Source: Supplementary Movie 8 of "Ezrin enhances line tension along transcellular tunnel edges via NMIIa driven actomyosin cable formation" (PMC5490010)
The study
The authors use cultured human umbilical vein endothelial cells (HUVECs) treated with exoC3, a bacterial toxin that inhibits RhoA. Such toxins were already known to open transient tunnels through single endothelial cells, called transendothelial cell macroapertures (TEMs). The authors ask what sets the size of these tunnels and test proteins linked to the actin cytoskeleton, including ezrin, which links actin filaments to the plasma membrane.

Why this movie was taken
It shows live cells depleted of ezrin. HUVECs were treated for 24 h with ezrin siRNA and for 24 h with exoC3 at 100 μg/ml. It is a single phase-contrast panel in grey levels, with no fluorescent marker and no untreated control alongside. The caption gives 1 frame per minute; the file has 21 frames, so about 20 min if every recorded frame is kept. No clock or scale bar is visible in the first and last frames, and the time since toxin addition at the first frame is not stated exactly.

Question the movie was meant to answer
In ezrin-depleted, toxin-treated cells, do tunnels form, and if so, how do their number, size, shape and edges change over time?

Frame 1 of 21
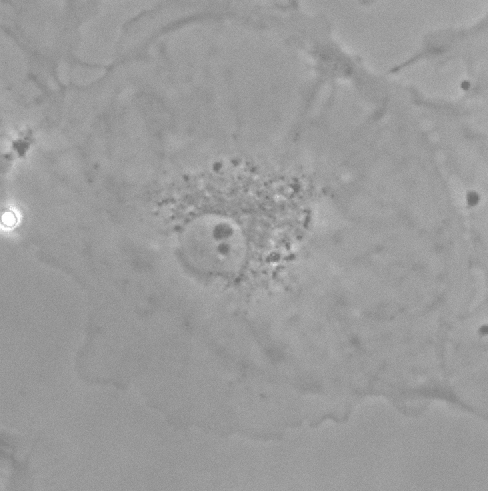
A single, very flat endothelial cell fills most of the view, with parts of neighbours around it. Its nucleus, with two dense nucleoli, sits in a cap of granular cytoplasm, probably mitochondria, lysosomes and other vesicles. Beyond this cap stretches a broad, nearly organelle-free sheet, thin enough to give little phase contrast.

Normally RhoA, through ROCK and myosin II, keeps actin bundled into contractile stress fibres that limit spreading and help hold the cell's height. ExoC3 ADP-ribosylates RhoA and inactivates it. In other work, such relaxed cells spread and thin until apical and basal membranes meet and fuse, opening a tunnel. Membrane tension then widens the hole, while line tension and actin assembled at its rim resist, and membrane waves later close it. Ezrin tethers actin to the membrane, so its loss could weaken that rim or alter membrane tension; this movie tests the outcome.

The cell already looks relaxed: the sheet is widely spread, prominent parallel stress fibres are not evident, and the free margin is thin and scalloped. I see no clear tunnel through the sheet yet; the concave bays along its margin look like edge indentations. One rounded patch between the cap and the upper border is smoother than the rest of the sheet, though not as featureless as bare substrate. It is therefore probably an especially thin area, possibly an older tunnel that has been refilled. Without a control, this flatness cannot be assigned to the toxin or to ezrin loss separately.

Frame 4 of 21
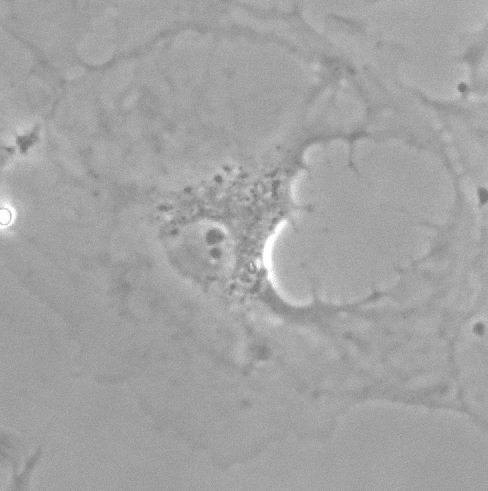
A transendothelial tunnel has opened within about a minute, in the thin sheet beside the organelle cap, and is still widening. It began nearly round, bounded by cytoplasm inside the cell's border, which argues against a gap between cells. Its diameter has since nearly doubled, to more than twice that of the nucleus. Membrane tension probably drives this dewetting-like opening; the rim's outward advance was fastest at first, but the rim has not stalled.

As the rim retreats, it becomes scalloped. Fine processes reach inward from its cusps, probably retraction fibres left where the sheet still adheres to the substrate, while the rim bows outward between them. On the nuclear side, the tunnel has pushed into the organelle cap, which is narrower. The strong halo there suggests a steep, thickened edge where displaced cytoplasm piles up.

Continued widening would fit an actin rim weakened by ezrin loss, but phase contrast shows neither actin nor tension, and there is no control. I see no closing membrane waves yet.

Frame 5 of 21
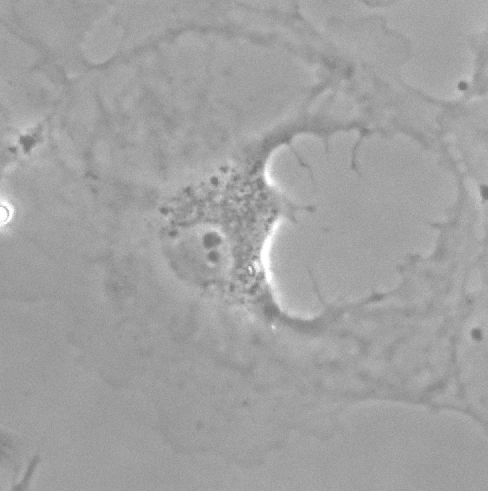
The tunnel is still widening, but its opening has become uneven. The rim gives way mainly on the upper nuclear side, where it cuts a deep new lobe into the organelle cap, and more modestly at the lower nuclear corner. Beside the nucleus and along the outer side near the cell border it hardly moves. Thick, organelle-rich cytoplasm and the narrow strip of sheet left at the border probably resist retraction there, though local adhesion could also differ.

Between the two nuclear-side lobes, a cusp lags behind, and the dense tip of its process stays in place. Elsewhere, retraction fibres lengthen as the rim withdraws from them. This supports the earlier reading that these processes are anchored to the substrate, and that adhesions pin the rim into scallops. The stronger halo and denser band around the new lobe suggest that displaced cytoplasm is thickening the edge.

Tension therefore still seems to outweigh rim resistance locally. No closing membrane wave has appeared, and no second tunnel is evident.

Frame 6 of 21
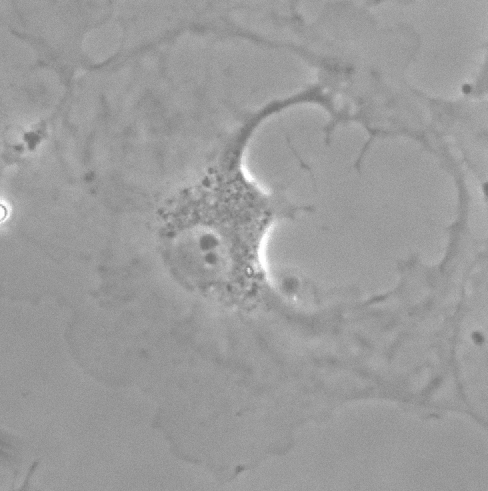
The tunnel is now behaving differently at its two ends: the upper nuclear-side rim is still retracting fast, while the lower nuclear corner has stopped opening. The upper lobe has swept outward into the sheet, merging smaller scallops into one smooth arc backed by a thicker dark band, probably cytoplasm collected by the retreating rim. Its retraction fibre keeps its dense anchor in the same place while the rim moves away, although the part nearest the rim is too faint to follow. This strengthens the adhesion reading: once the rim slips past an anchor, tension and line tension can round it into a wider arc.

At the lower corner the halo has weakened, so the steep edge there may be starting to flatten, and closure could begin from it. No advancing membrane front is clear, however. The round dark body over this corner has drifted in steadily from outside the cell since the tunnel opened, so it is a particle floating above the cell and is not evidence for a closing wave. Beside the nucleus and along the outer border, the rim moves little.

The opening is now about three nuclear widths across, so widening at the upper end still dominates.

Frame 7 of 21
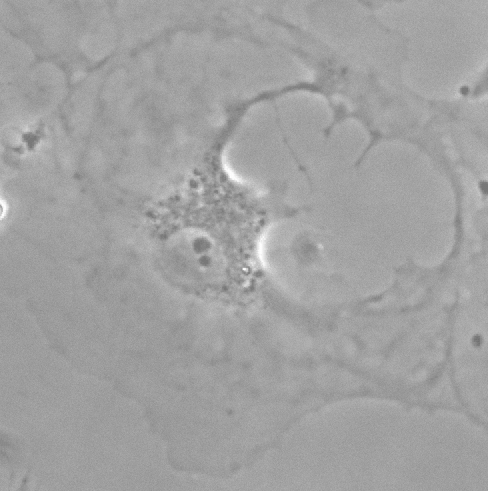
The tunnel keeps enlarging mainly at its upper nuclear-side lobe, where the rim cuts further into the organelle cap, while the rim beside the nucleus and along the outer border stays nearly pinned. The nucleus and its organelles shift slightly away from the opening, probably because the retreating rim displaces the cytoplasm. Away from the tunnel, the cell's thin free margin also spreads outward, so active protrusion could be pulling the cap too, and may help keep the sheet under tension.

The fibre inside the upper lobe now shows clearly as a thin tether running to the rim, lengthening as the rim retreats from its anchor.

The lower corner remains blunt, and a small grey veil appears at the cusp between the lobes, possibly thin protrusions. The drifting particle has crossed into the middle of the lower lobe, and its blurred outline hides any faint sheet beneath it. Sustained closure is not yet evident.

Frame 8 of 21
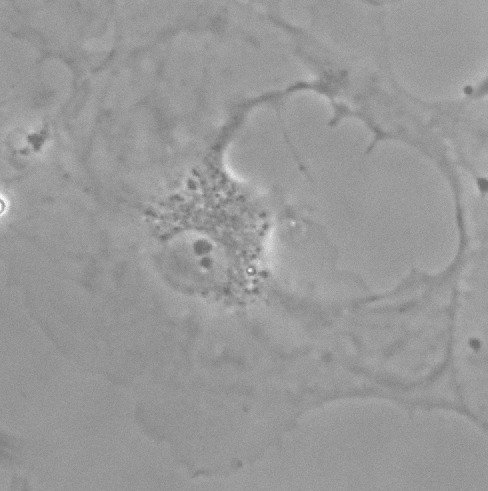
The tunnel has switched from mainly widening to beginning to close, from its nuclear side. A thin lamella now spreads from beside the organelle cap across the lower lobe, its faint, curved front reaching well into ground that was open a minute ago. This supports the earlier suspicion of a closing wave at the lower corner. The steep halo beside the nucleus has softened and moved slightly toward the opening, consistent with cytoplasm flattening into the new sheet. In other work, such waves are driven by Arp2/3-dependent actin assembly; that is probable here, but phase contrast does not show actin.

The upper lobe has nearly stalled, and its fibre remains anchored, while the outer rim still edges outward and the far cusps' processes shorten. Closure is therefore local, not a uniform tightening of the rim. The cell's lower free margin also keeps spreading, so protrusion is not confined to the tunnel. Ezrin depletion has evidently not abolished membrane extension, though residual ezrin or related proteins could contribute.

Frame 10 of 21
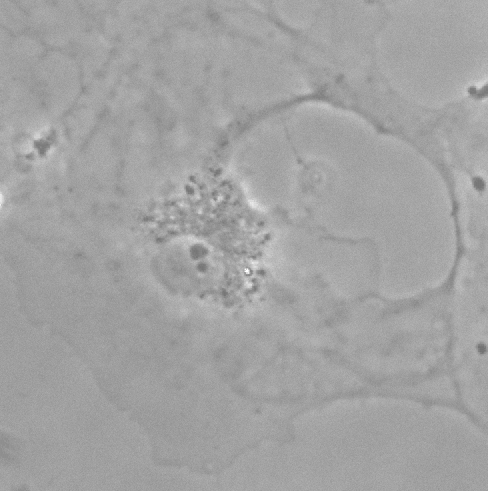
The tunnel is still closing and opening at once, on opposite sides. The lamella from beside the organelle cap has pushed further across the lower lobe, and its front is now a distinct squared edge, dark along the upper side. Its persistence over successive minutes strengthens the closing-wave reading; the dark edge may be a slightly thickened, actin-rich front, though actin is not visible here.

The far rim has meanwhile lost its cusps. Their inward processes shorten and disappear, and the rim moves outward into one nearly smooth arc; the lower outer rim also retreats and loses its cusp. Most likely the substrate anchors let go, so tension and rim line tension could round the edge. The thin tether in the upper lobe still holds its anchor.

Rim resistance and closure thus look like separate activities: the rim yields where unpinned while protrusion fills from the nuclear side. The ringed body near the tether is probably the drifting particle, not membrane.

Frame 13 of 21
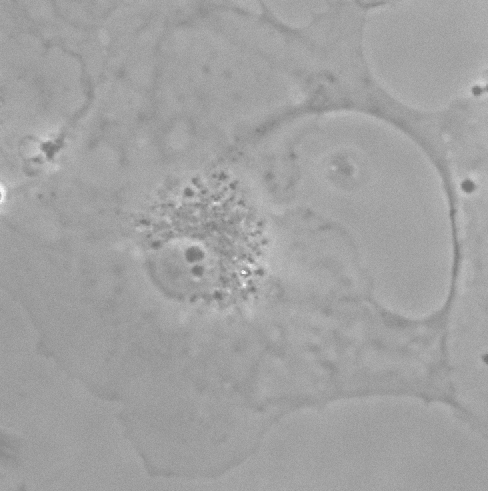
The cell is now closing the upper lobe too, by spreading a second lamella from its organelle cap, so closure no longer depends on the lower sheet alone. The steep halo beside the cap shrinks first and then vanishes as a faint grey sheet with dark, ruffle-like folds moves in; it now reaches roughly to the tether's anchor, and the tether is no longer distinct, probably overrun. Nearby, the dark band behind the upper rim fades and the rim edges inward, as if piled-up cytoplasm were flattening back out.

The earlier lamella has not kept pace: its squared corner has drawn back into a rounded front. Protrusion thus seems to come in local waves that advance and stall, plausibly bursts of actin assembly, though actin is not visible.

On the far side, the lower outer rim still retreats while the border strip stays put. The tunnel is being reshaped into a smooth crescent away from the nucleus, smaller but far from sealed.

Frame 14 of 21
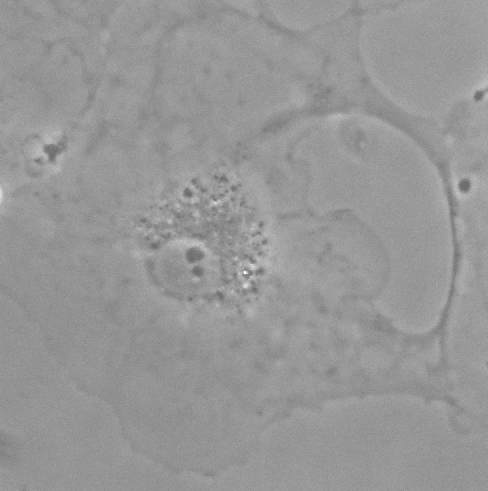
The cell's lower lamella has resumed its advance, so tunnel closure is again led from beside the nucleus. Its rounded front moves nearly half a nuclear width in about a minute and narrows the gap to the outer rim by roughly a third. This renewed push after a pause strengthens the idea of local, repeated bursts of protrusion, probably driven by branched actin. Dark folds on the sheet and a darker line along its upper edge suggest ruffling or slight thickening, though phase contrast cannot show the actin itself.

The upper lamella gains less ground, but its front is now sharper. The two sheets almost meet, with only a notch between them, so they may soon share one front.

The rim beneath the upper border creeps inward, while the lowest part of the tunnel still deepens and the outer strip holds. Protrusion on one side thus continues to outpace residual opening, without a uniform purse-string-like tightening.

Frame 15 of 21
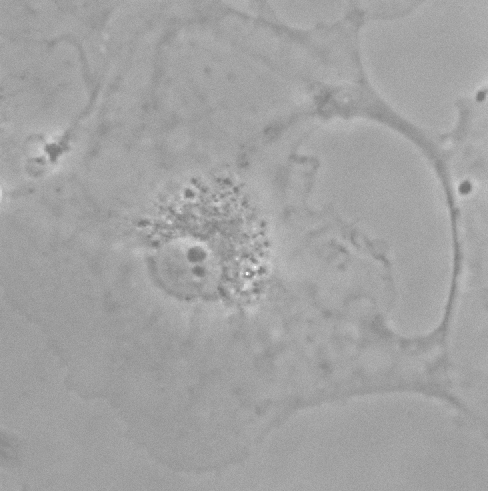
The cell's closing sheet pauses and reorganises rather than gaining much ground. The lower lamella's leading tip advances only slightly, while its domed upper shoulder loses its smooth outline and sinks back into a slanting edge crossed by dark folds. This looks like ruffling: membrane that is still protruding but poorly attached probably lifts and folds back, so the last minute's gain is only partly kept. That supports advance by bursts and stalls.

The upper lamella creeps outward, and a sharper dark fold now crosses its upper corner. The dark seam between the two sheets has faded, suggesting that they are joining into one front, although low contrast could hide a remaining gap.

The rim below the upper border becomes finely uneven with a weaker halo, perhaps beginning its own small protrusions. The outer strip holds, and the lowest part deepens marginally. The ringed body now overlies the upper rim, confirming that it drifts independently of the sheet.

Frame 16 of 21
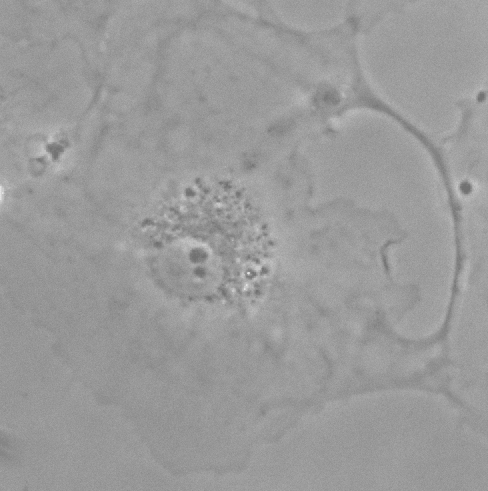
The cell resumes closure with a renewed, uneven push of the lower lamella. The slanting, folded edge of a minute ago is replaced by a faint, thin sheet that spreads upward and outward, regaining the lost shoulder, while a second lobe advances below it and roughly halves the narrowest gap to the outer rim. Between these lobes, the front lags at a sharp dark fold, probably membrane that ruffled up or failed to attach. So the ruffling was a pause, not the start of collapse, consistent with local bursts of actin assembly.

The upper lamella gains little and its corner fold disappears, but its front now meets the lower sheet at a shallow angle, strengthening the idea that they have joined.

At the upper rim, the nuclear-side part loses its halo and a small protrusion appears, as suspected earlier. Farther out, the rim instead retreats slightly and the border strip narrows, suggesting that it is still under tension. Closure and residual opening therefore continue side by side.

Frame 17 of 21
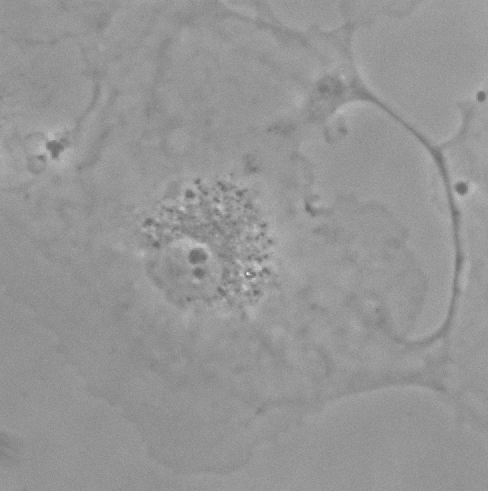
The cell turns its uneven closing sheet into one continuous front. The lagging notch between the two lower lobes fills, the sharp fold there disappears, and the sheet now bulges toward the outer rim along a smooth, faint edge. The membrane probably flattened and re-extended, so the fold marked a temporary stall. Its leading part gains less than in the last minute, so this is mostly infilling. A new dark fold now sits where the upper and lower sheets meet, probably a ruffle, while the upper front barely advances.

At the nuclear-side end of the upper rim, the small protrusion grows into a rounded veil with its own fold, giving closure another starting point.

The upper part of the border strip becomes thinner and straighter, mainly because its outer edge moves inward. It bends sharply where an adjoining cell edge meets it. This suggests a taut cable pulled at an attachment, although tension is not measured. It has not broken, and the tunnel remains open.

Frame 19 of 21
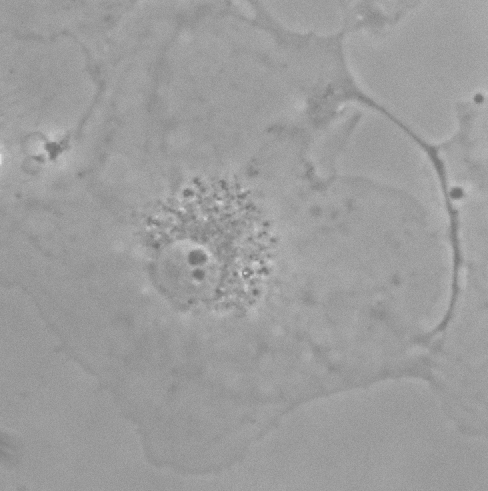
The cell makes its largest closing gain for several minutes, as the lower lamella almost spans the tunnel. It spreads upward and outward in two steps. First its upper edge carries a sharp dark fold near the border strip, then the fold disappears and the edge becomes a smooth, faint arc, again as if a ruffle had flattened into attached sheet. The dark curve at the tunnel's lowest end is largely lost where the lamella reaches it, so the two membranes may be joining there. A faint front and halo along the strip leave room for a narrow slit, and fusion cannot be proved in phase contrast.

The upper lamella behaves differently. The rounded veil noted earlier did not last: it gave way to an irregular, ruffled front, and then a straight-edged sheet extended from the upper rim, leaving a notch between it and the lower sheet.

The border strip shifts slightly inward but stays intact. The remaining opening is mainly the upper outer pocket, so lamellar spreading, probably actin-driven, is now outpacing rim retraction in this ezrin-depleted cell.

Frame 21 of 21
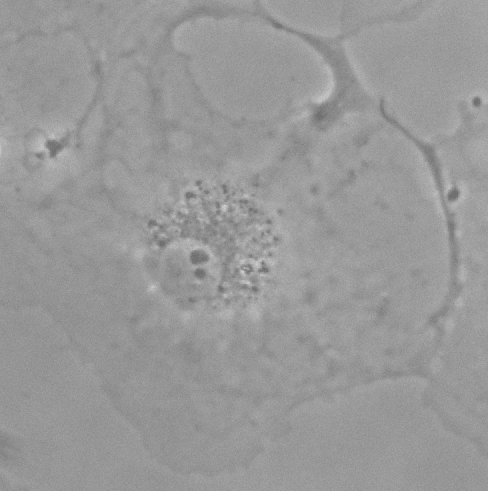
The cell opens a second transendothelial tunnel just as it nearly seals the first. The new hole appears within about a minute beyond the first tunnel's upper rim, smooth, round and slightly wider than the nucleus. It opens inside the unusually smooth patch of sheet present since the start, so a site that was already thin, or an older refilled tunnel, may have been the weak point. It roughly doubles in width over the next minute. It widens more sideways than toward the nucleus, and a dark band with a strong halo along its outer side suggests displaced cytoplasm piling up there. Its nuclear-facing edge is fainter and stepped, perhaps pinned or already protruding. Closing the first tunnel may also have restored tension: a dewetting model for these tunnels has membrane tension fall as total tunnel area grows (PMC10959525). Phase contrast cannot show tension.

In the first tunnel, joined lamellae fill the upper outer pocket and approach the border strip. Only faint traces of a front remain, so complete fusion is unproven. The strip's upper dark line now ends in a hook, so it may have snapped there or flattened into the new sheet.

This toxin-treated, ezrin-depleted cell can therefore open wide tunnels repeatedly and still close one by membrane spreading; without a control, ezrin's contribution remains unresolved.

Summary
RhoA inhibition probably leaves this endothelial cell relaxed and thin enough for its apical and basal membranes to fuse. Membrane tension can then widen the hole, while rim line tension and adhesion resist and lamellae refill it. At 0 min the cell is a broad sheet without an evident tunnel. Within the first minute one opens beside the organelle cap. It widens unevenly to about three nuclear widths by 5 min, roughly nine times the nuclear area, with a scalloped rim and fibres probably anchored to the substrate. From about 7 min a lamella spreads from the nuclear side while the far rim still retreats. By 9 min that rim has lost its cusps and smoothed. A second lamella joins by 12 min. Closure proceeds in bursts and stalls, with folds that flatten, and nearly spans the tunnel by 18 min. Around 19 min a second tunnel opens in an unusually smooth patch of the adjacent sheet and widens by 20 min, as the first is almost sealed. Times assume one frame per minute.

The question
The movie answers partly. In this cell tunnels do form: one is open by frame 2 and another by frame 20. The first grows very wide (frames 2–6). Its shape changes from nearly round to lobed and scalloped (frame 6), then to a smooth crescent (frame 13). Its edges behave differently by region: the nuclear side becomes protrusive lamellae (frames 8–19), while the outer side stays a narrow strip. Closure is nearly complete by frame 21, but fusion is not proved. The study's separate movie of cells given toxin without siRNA (Supplementary Movie 1) offers a comparison. There too one cell opens several tunnels, but the largest reaches only about two nuclear widths and is almost refilled about 8 min after opening, against about 19 min here. That difference fits a weaker rim after ezrin loss, but one cell per condition cannot establish it, and knockdown is not visible.

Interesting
The second tunnel opens as the first nearly closes. Closing might restore sheet tension and trigger the next opening, or the smooth patch, possibly an old refilled tunnel, may simply be the thinnest site. In the toxin-only movie a new tunnel also opens while its neighbour is closing, so such overlap does not require ezrin loss. The timing is clear but the cause is speculative. Membrane-tension probes or tether pulling, plus maps of sheet height before many successive tunnels, would test it.

Closure comes mainly from the nuclear side, in advances and stalls, while the border strip adds little. Cytoplasm near the nucleus may supply more actin or membrane. This is not a general rule, because in the toxin-only movie the largest tunnel begins to refill from its side away from the nuclei. The asymmetry is clear in this cell; the mechanism is a guess. Live actin and Arp2/3 imaging, with acute Arp2/3 inhibition, would test it, as would comparing tunnels at different distances from nuclei.

Early retraction fibres stay in place as the rim scallops, and the far rim smooths once its cusps disappear. Adhesions may therefore help limit tunnel size and shape, alongside rim actin. I am moderately confident. Paxillin imaging, micropatterned substrates or integrin blockade, with and without ezrin, would separate adhesion from rim effects.

